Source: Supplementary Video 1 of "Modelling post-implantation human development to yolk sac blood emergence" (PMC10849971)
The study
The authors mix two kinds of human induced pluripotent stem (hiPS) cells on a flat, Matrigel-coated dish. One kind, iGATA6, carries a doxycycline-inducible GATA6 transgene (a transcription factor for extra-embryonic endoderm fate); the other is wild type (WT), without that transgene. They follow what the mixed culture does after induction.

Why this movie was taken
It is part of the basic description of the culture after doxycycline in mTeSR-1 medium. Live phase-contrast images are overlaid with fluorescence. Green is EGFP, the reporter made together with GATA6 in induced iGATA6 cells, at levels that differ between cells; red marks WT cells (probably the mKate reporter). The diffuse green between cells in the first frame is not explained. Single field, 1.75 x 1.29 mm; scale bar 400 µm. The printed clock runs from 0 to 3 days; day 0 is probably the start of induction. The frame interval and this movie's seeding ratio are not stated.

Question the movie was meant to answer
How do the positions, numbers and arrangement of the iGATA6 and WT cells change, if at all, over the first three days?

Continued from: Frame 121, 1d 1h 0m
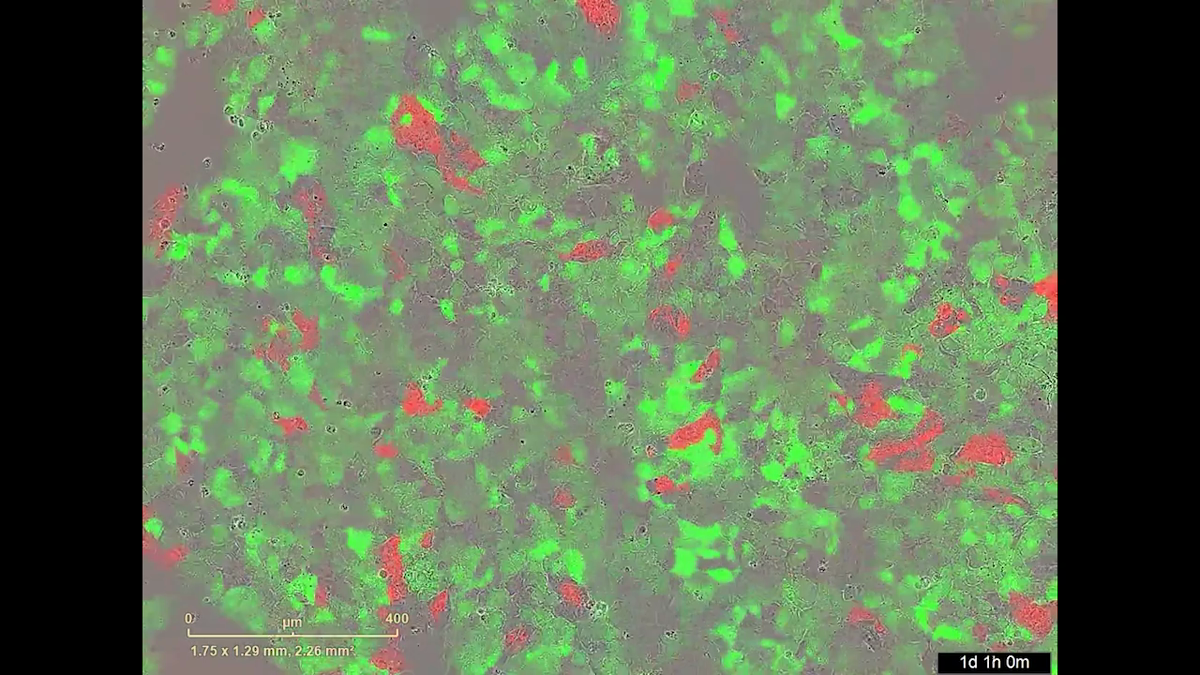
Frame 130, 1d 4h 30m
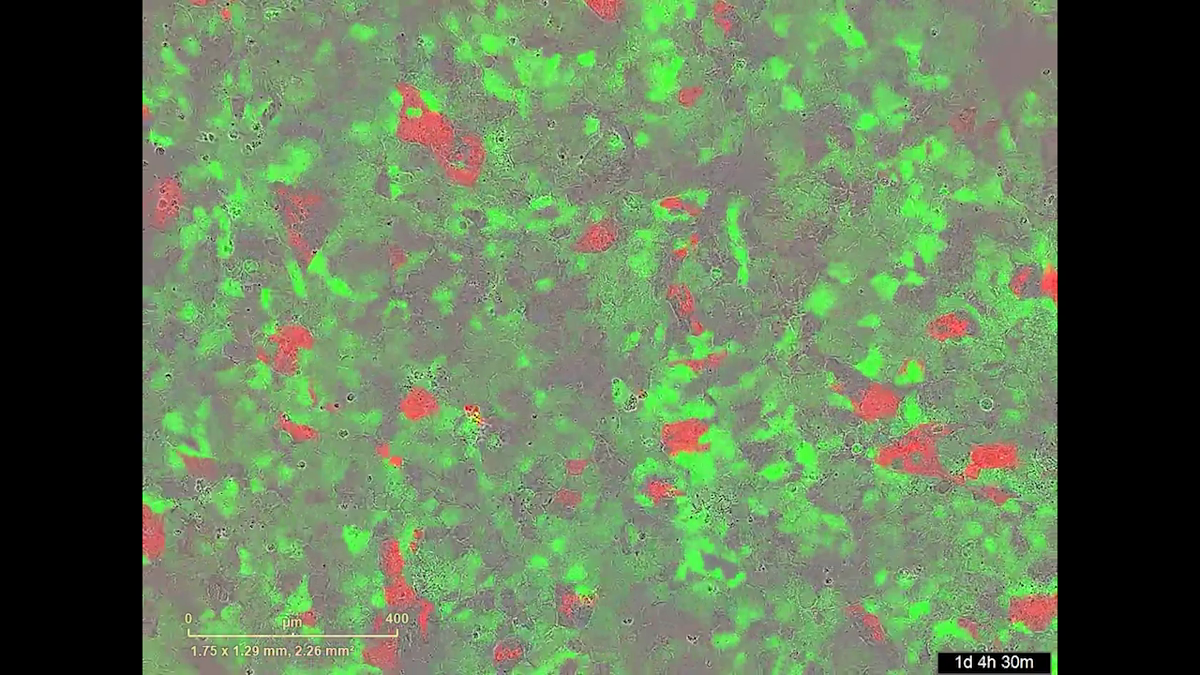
The WT cells are gathering into compact domains within an almost closed sheet. The ragged group below the left-edge colony rounds up, the bent central group becomes blocky, and the right-hand band thickens into a triangular patch almost touching its neighbour. At lower left, a WT column links with the group below. Preferential WT adhesion fits both this compaction and these contacts, with growth possibly adding cells. Sorting is still incomplete: the upper-left mass keeps an EGFP-positive cell, its tail curls around another gap in WT signal, and many WT cells remain dispersed.

The left-edge gap and upper central pocket fill with flat, dim cells, leaving mainly the upper-right corner open. Beside the pocket, two bright iGATA6 cells align into one thin strand by 1d 4h, probably stretched or squeezed by neighbours.

One small WT group left of centre shrinks and rounds, then becomes speckled with mixed signal by 1d 4h 30m. This is probably death and fragmentation; mixed signal in debris is not evidence that WT cells express GATA6.

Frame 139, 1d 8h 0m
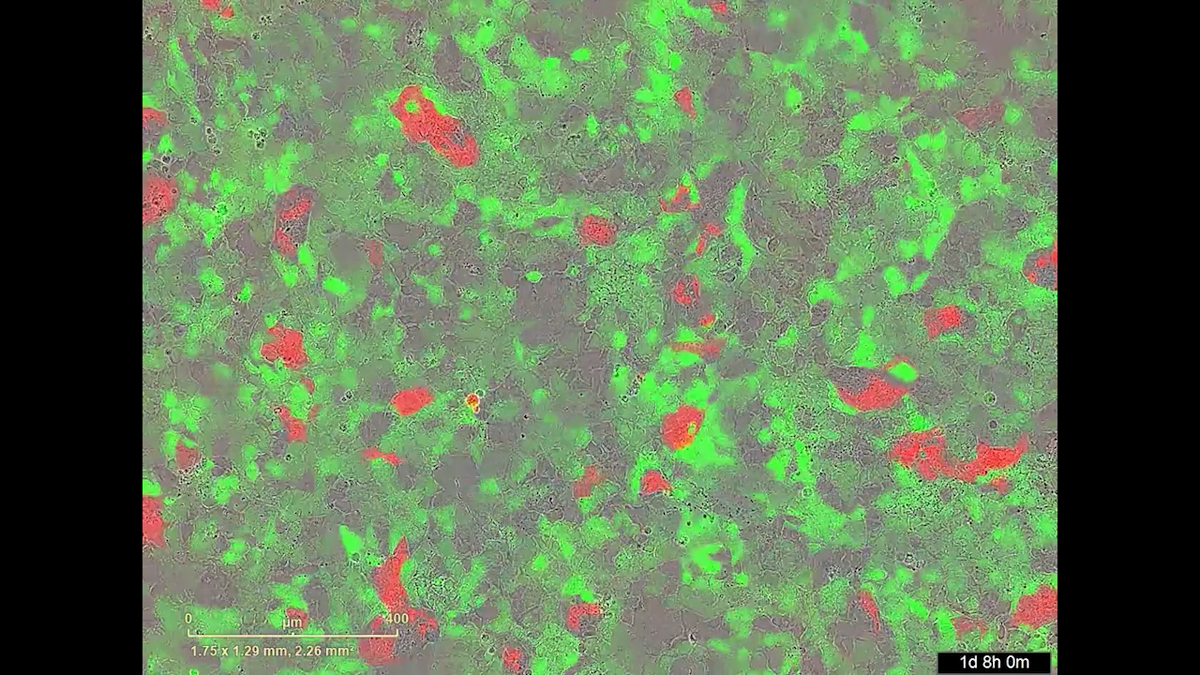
WT cells keep consolidating by joining neighbouring groups. In the right-hand tissue, the triangular patch links to its neighbour by about 1d 6h 30m, then the bridge thickens into one curved band. Above it, another WT group extends to a small patch next to a bright iGATA6 cell, leaving that cell at its edge. The upper-left mass becomes a compact rod as the gap in its tail fills, but an EGFP-positive cell remains inside its end. Preferential WT adhesion fits these mergers, and division may enlarge the groups.

Some sorted domains may be larger than the WT reporter shows. Cells with little of either signal form a smooth-edged lens with the group above the band, and others surround the WT cells near the left edge in an oval. They could be WT cells with weak reporter, or poorly induced iGATA6 cells that still adhere like WT.

The speckled group left of centre condenses into one small body, supporting death. Many WT cells remain dispersed.

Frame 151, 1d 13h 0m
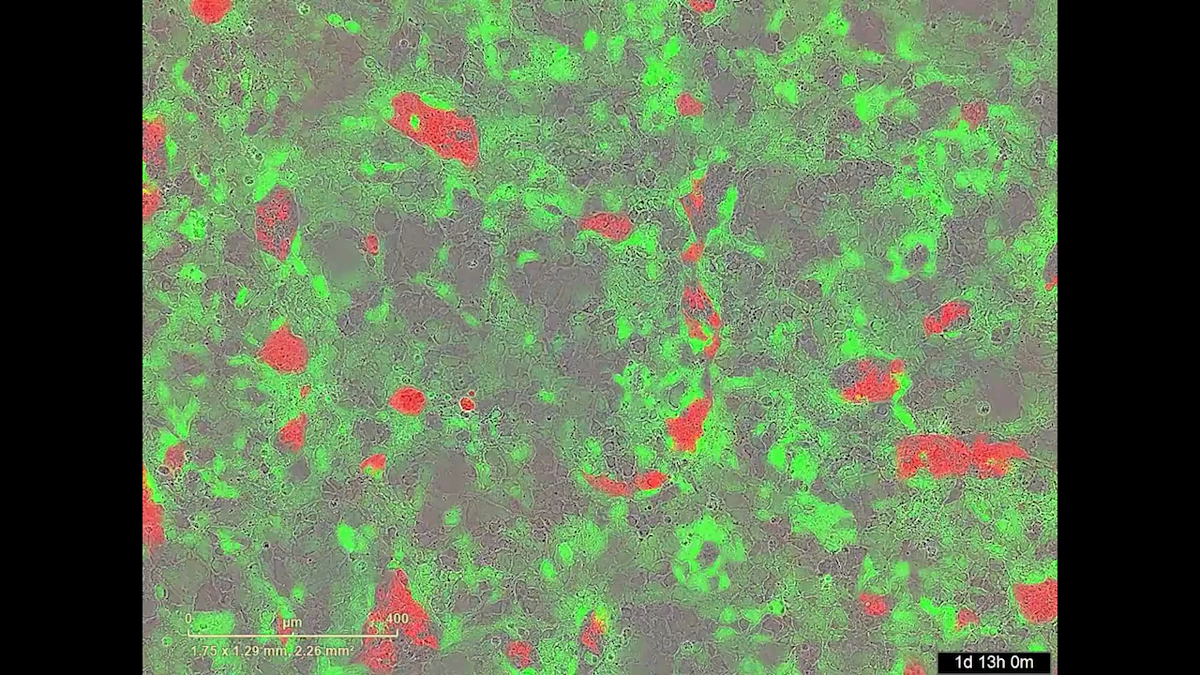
The iGATA6 cells now begin to arrange themselves locally. In the right-hand tissue, strongly EGFP-positive cells curve around a small core with little of either signal and nearly enclose it by 1d 12h. A second ring sharpens below the central WT column. GATA6 dose may be changing adhesion enough for high-expressing cells to wrap poorly induced ones, but the cores could also be WT cells with weak reporter, and the rings may not last.

WT cohesion strengthens too. In the lens, the WT patch absorbs its small neighbour while the bright iGATA6 cell between them is squeezed to the outer edge, as expected if WT–WT contacts displace it. The right-hand band thickens into a block, the lower-left groups merge into a wedge, and two central groups join in a smooth arc by 1d 12h. WT signal also fills most of the left oval, suggesting that some of its dim cells were weakly reporting WT cells, though WT growth is possible. The upper-left mass still holds its EGFP-positive cell.

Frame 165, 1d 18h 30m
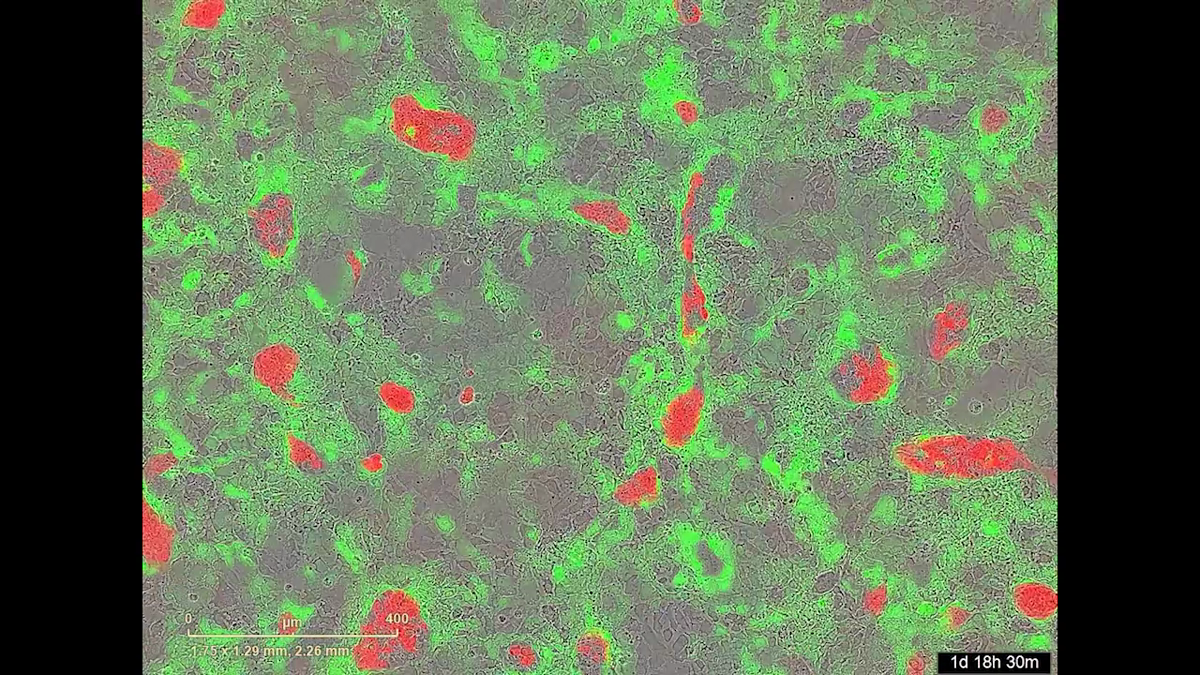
WT groups now mostly tighten their boundaries, as expected if WT–WT adhesion and tension along their borders minimise contact with iGATA6 cells. The lower central arc folds into two lobes by 1d 15h 30m, then one compact block. The right-hand band smooths into a lens, the lower-left wedge rounds, and the looped end of the central column draws in by 1d 16h 30m. Total WT area rises only about 3%, so reshaping explains this better than growth. The lens becomes a disc, with weakly labelled cells still inside its sharp margin. They therefore behave like WT neighbours, though their identity remains uncertain.

The iGATA6 layer meanwhile loses strong EGFP: the area of intense signal falls by about 40%. Dilution by division, weaker transgene output, loss of bright cells or flattening could do this; display scaling may add to it. The remaining bright cells look less scattered, some lining up in cords, including one leading to the upper central WT group. High GATA6 dose may favour mutual adhesion, but fading of isolated bright cells would leave the same picture. The lower ring lasts, stays bright and elongates with its core, while the right-hand ring flattens and weakens. The upper-left mass still contains EGFP signal.

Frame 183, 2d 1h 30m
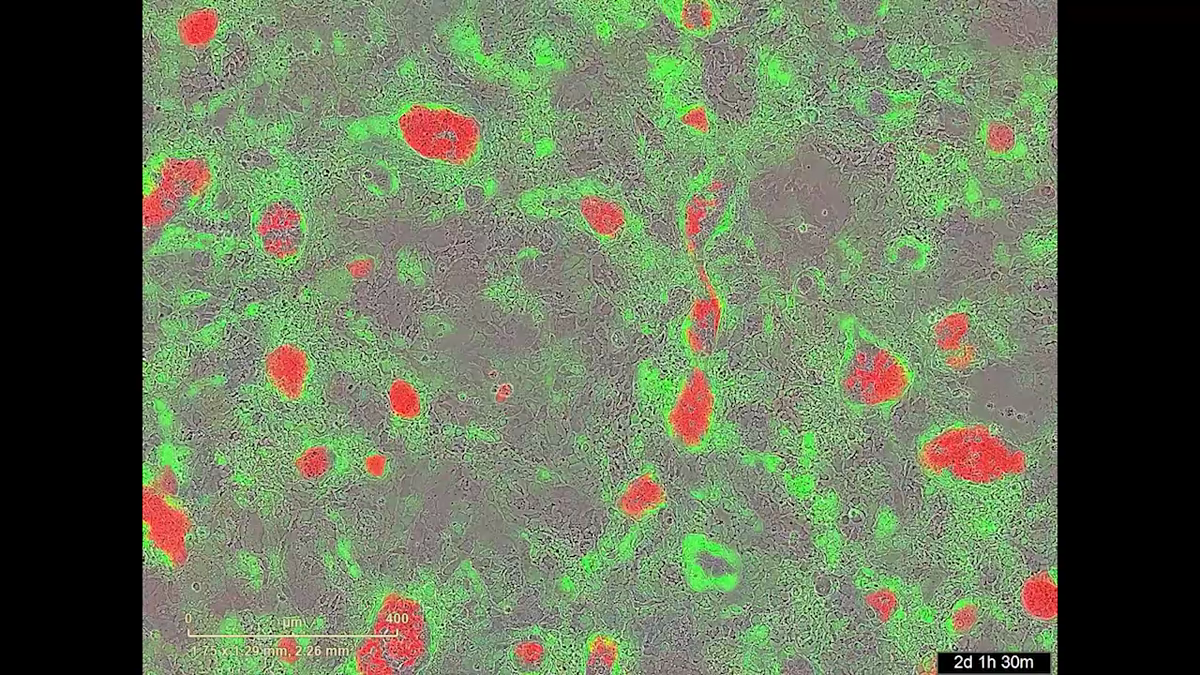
The WT groups become purer, more compact domains as iGATA6 cells border them more closely. The upper-left mass rounds into an oval, and its long-retained EGFP-positive cell fades from about 1d 19h and is nearly gone by 1d 20h. It vanishes in place, away from the margin, so sideways expulsion is unlikely; it may have died, been covered or lost its reporter. The right-hand lens shortens and thickens, losing most of its EGFP flecks. Cohesion and border tension fit this; the column group below enlarges modestly, so growth or merging probably contributes too.

The central column draws into two lens-shaped lumps joined by a thin thread, much as a tense cord beads. EGFP-positive rims now outline several WT groups, and a strand caps the disc, making it a teardrop. Rims stand out partly because intense EGFP elsewhere fades, its total area roughly halving. In the study's side-view movie, iGATA6 cells climb from the edge over the top of a WT disc by 48h, so these rims may be cells overlapping the margins rather than only encircling them. The lower ring persists and tightens around its weakly labelled core.

One small right-hand WT group becomes mixed and speckled at its lower end by 2d 0h 30m, from death or overlap.

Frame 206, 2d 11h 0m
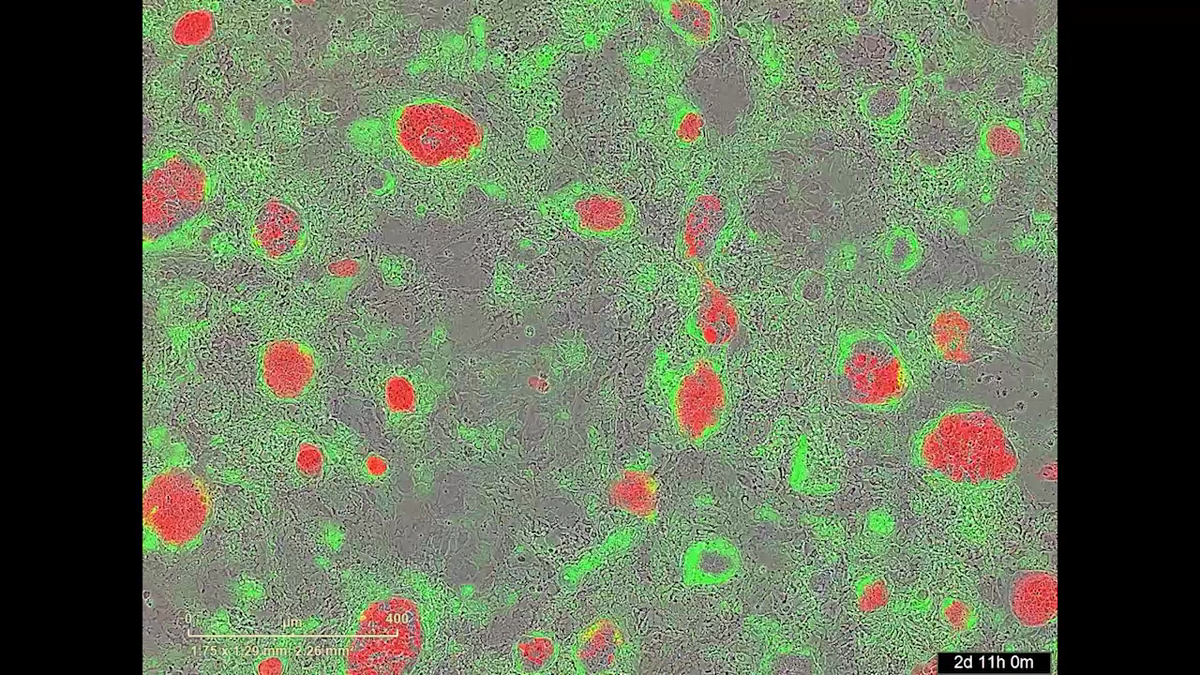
The WT domains are relaxing into discs and ovals, as expected when cohesive tissue under border tension minimises its contact with surrounding iGATA6 cells. The right-hand lens deepens into a broad dome, the lower-left wedge rounds up, and the teardrop loses its point by about 2d 9h. Most domains also enlarge: total WT area rises by about 17% without a rise in the number of groups, and the dome by about 20%. WT growth fits, though flattening or spreading could do the same. In the central column, the thread between the lumps thins and shortens but is not clearly cut. Most groups stay separate, so reshaping and enlargement now outweigh merging.

Strongly EGFP-positive iGATA6 cells are becoming rarer, but those that remain gather along borders. The trailing cord beside one upper central WT group draws into a closer rim, and loose bright clusters at lower right condense into a wedge. The right-hand ring, which had flattened and opened into an arc, closes again around its weakly labelled core by about 2d 4h 30m, while the lower ring rounds. Re-closing round the same core suggests that this association is more stable than the ring's shape. Rims could reflect preferential wrapping or endoderm-like cells overlapping the domain edges. The speckled right-hand group survives as a crescent, making wholesale death unlikely.

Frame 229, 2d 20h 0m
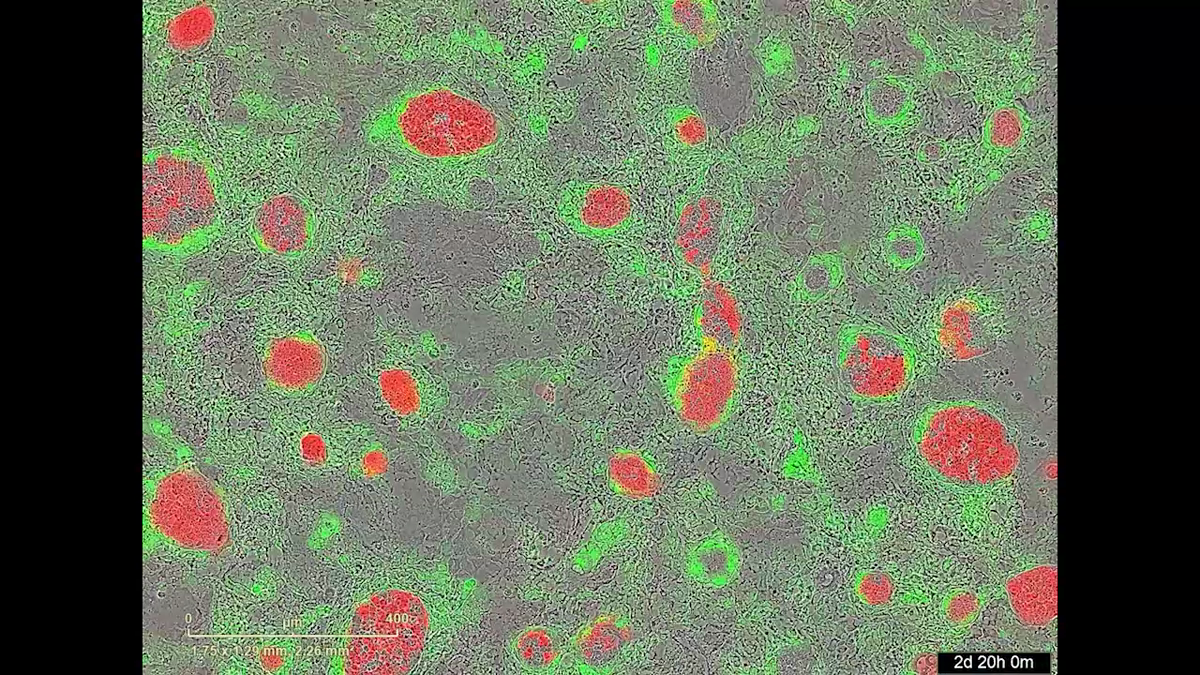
The WT domains are holding their sorted, rounded form while enlarging. Total WT area rises by about 17% in nine hours at a steady number of groups; the upper-left oval and the domains on the left edge gain, and the right-hand dome rounds into a fuller oval. Proliferation inside a cohesive, pluripotent-like tissue would explain this, although spreading or pull from the surrounding sheet could contribute.

In the central column, the middle lump and the group below close their gap by about 2d 15h, but overlapping EGFP and WT signal marks the contact. iGATA6 cells are probably caught between or lying over the two, so fusion is not established. The thread above loses continuous WT signal from about 2d 14h to 2d 16h 30m, then bridges the lumps again by 2d 20h. It may have parted and rejoined, or been covered by iGATA6 cells, so its fate does not test border tension.

The iGATA6 cells still recruit to borders: a bright cluster reaches a weakly labelled, thinly rimmed core by about 2d 15h, then spreads into a nearly complete rim. Migration or tissue flow, not just induction in place, can therefore build rims.

Small WT groups fare less evenly. One left of centre dims and turns speckled between 2d 16h and 2d 17h while keeping its place, as an EGFP-positive patch comes up against it. Covering by iGATA6 cells fits at least as well as death.

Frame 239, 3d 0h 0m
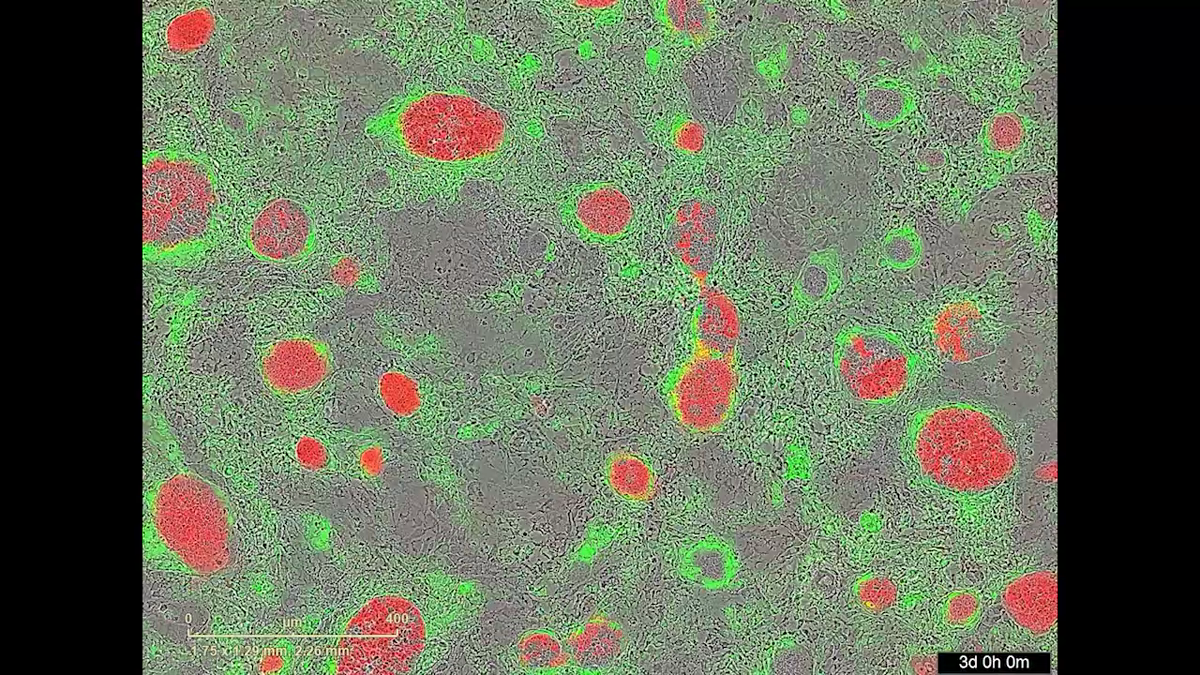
WT cells end the three days as cohesive discs and ovals within an iGATA6 layer, so the sorted arrangement is now largely stable. The domains still enlarge, total WT area rising by about 9% in these four hours: the upper-left oval widens and the right-hand dome deepens. Growth inside cohesive tissue fits, though spreading could contribute. The lower-left domain lengthens into a paler, tapered end by about 2d 23h, so surrounding tissue may still stretch it against its tendency to round.

WT domains also still approach one another. Two small groups at the bottom nearly touch, and the central column's thread shortens into a tapered neck, while EGFP overlap still marks the contact below.

The small left-hand group that turned speckled regains a clear WT signal by about 2d 22h, with the EGFP-positive patch still beside it. Temporary covering is therefore more likely than death.

EGFP-positive rims persist around WT domains and weakly labelled cores. This supports lasting iGATA6 organisation at borders, but cannot distinguish wrapping from overlap or show what fate each population has acquired.

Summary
Doxycycline makes iGATA6 cells produce GATA6, so two initially similar hiPS populations diverge while sharing one tissue. EGFP becomes clear within colonies by about 2h and is visibly unequal between cells by 6h 30m. Colonies first contract, then spread from 3h to 6h 30m and fuse, probably through cadherin junctions, into a nearly closed sheet (about 96% of the field) by 1d 4h 30m. WT cells begin dispersed among iGATA6 cells. They first regroup around 13h 30m to 17h, before the sheet closes, but the groups keep changing shape and become clearly compact only from about 1d 4h 30m. By 1d 18h 30m their boundaries are smoother, and from 2d 11h most large groups are discs or ovals. From 1d 18h 30m to 3d the number of groups hardly changes while total WT area rises by about 70%. Strong EGFP peaks near 1d 8h, then fades: mean signal in the iGATA6 layer falls by about 40%, and the cells that stay bright gather at many borders. Preferential WT adhesion and border tension, followed by growth, would explain this order, but the movie measures none of them directly. Mouse ES cells do adhere to one another more strongly than XEN cells do (PMC9481465).

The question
The movie answers the arrangement part clearly. WT cells go from scattered singles and small groups (0d 0h to 9h 30m), through irregular, partly mixed patches (1d 1h), to compact domains (1d 18h 30m) and rounded discs within an iGATA6 layer, many with EGFP-positive rims (3d 0h). Positions are answered partly: groups merge, deform and shift, but single cells cannot be followed throughout. Numbers are answered for groups, not cells. WT groups fall from about 60 to 80 at 13h 30m, depending on how small a group is counted, to just over 30 by 1d 18h 30m, then hold steady. WT area grows from about 5.7% of the field to 9.5% by 3d, which suggests proliferation, but spreading, thickness and entry at the field edge are not controlled and divisions are not resolved. Without an uninduced control, the movie cannot show that GATA6 causes the sorting, although WT cells mixed with GATA6-transduced hiPS cells also sorted into compact clusters in earlier work (PMC4729822).

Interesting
Several rounded cores with little of either signal acquire EGFP-positive rims (from 1d 13h; several at 3d), and one ring opens by 2d 1h 30m and closes again around its core by 2d 4h 30m. The cores could be WT cells with a silenced reporter or poorly induced iGATA6 cells that sort like WT; a GATA6-transduced population alone can segregate into GATA6-positive cells and compact OCT4- and NANOG-positive clusters (PMC4729822). The structures are clear, their identity is not. Transgene genotyping or in situ detection, with OCT4 and GATA6 staining, would decide.

The central WT column beads into lumps joined by a thread by 2d 1h 30m. The thread's WT signal is interrupted from about 2d 14h to 2d 16h 30m, then bridges the lumps again and shortens to a neck by 3d. It may have broken and rejoined, or been covered. I am moderately confident of the beading, less of its mechanism. Confocal stacks would show whether the thread breaks; laser cuts at the border and myosin inhibition would test tension.

Strong EGFP becomes rarer yet more confined to borders, and one bright cluster reaches a core by about 2d 15h. High GATA6 dose might favour border positions, or contact with WT-like cells might sustain expression while it fades elsewhere. Recruitment is fairly certain in that one case. The study's side-view movie shows iGATA6 cells climbing over a WT disc by 48h, so rims may be the visible edge of such a cover. Tracking sparsely labelled cells in three dimensions, with graded doxycycline, would separate these.

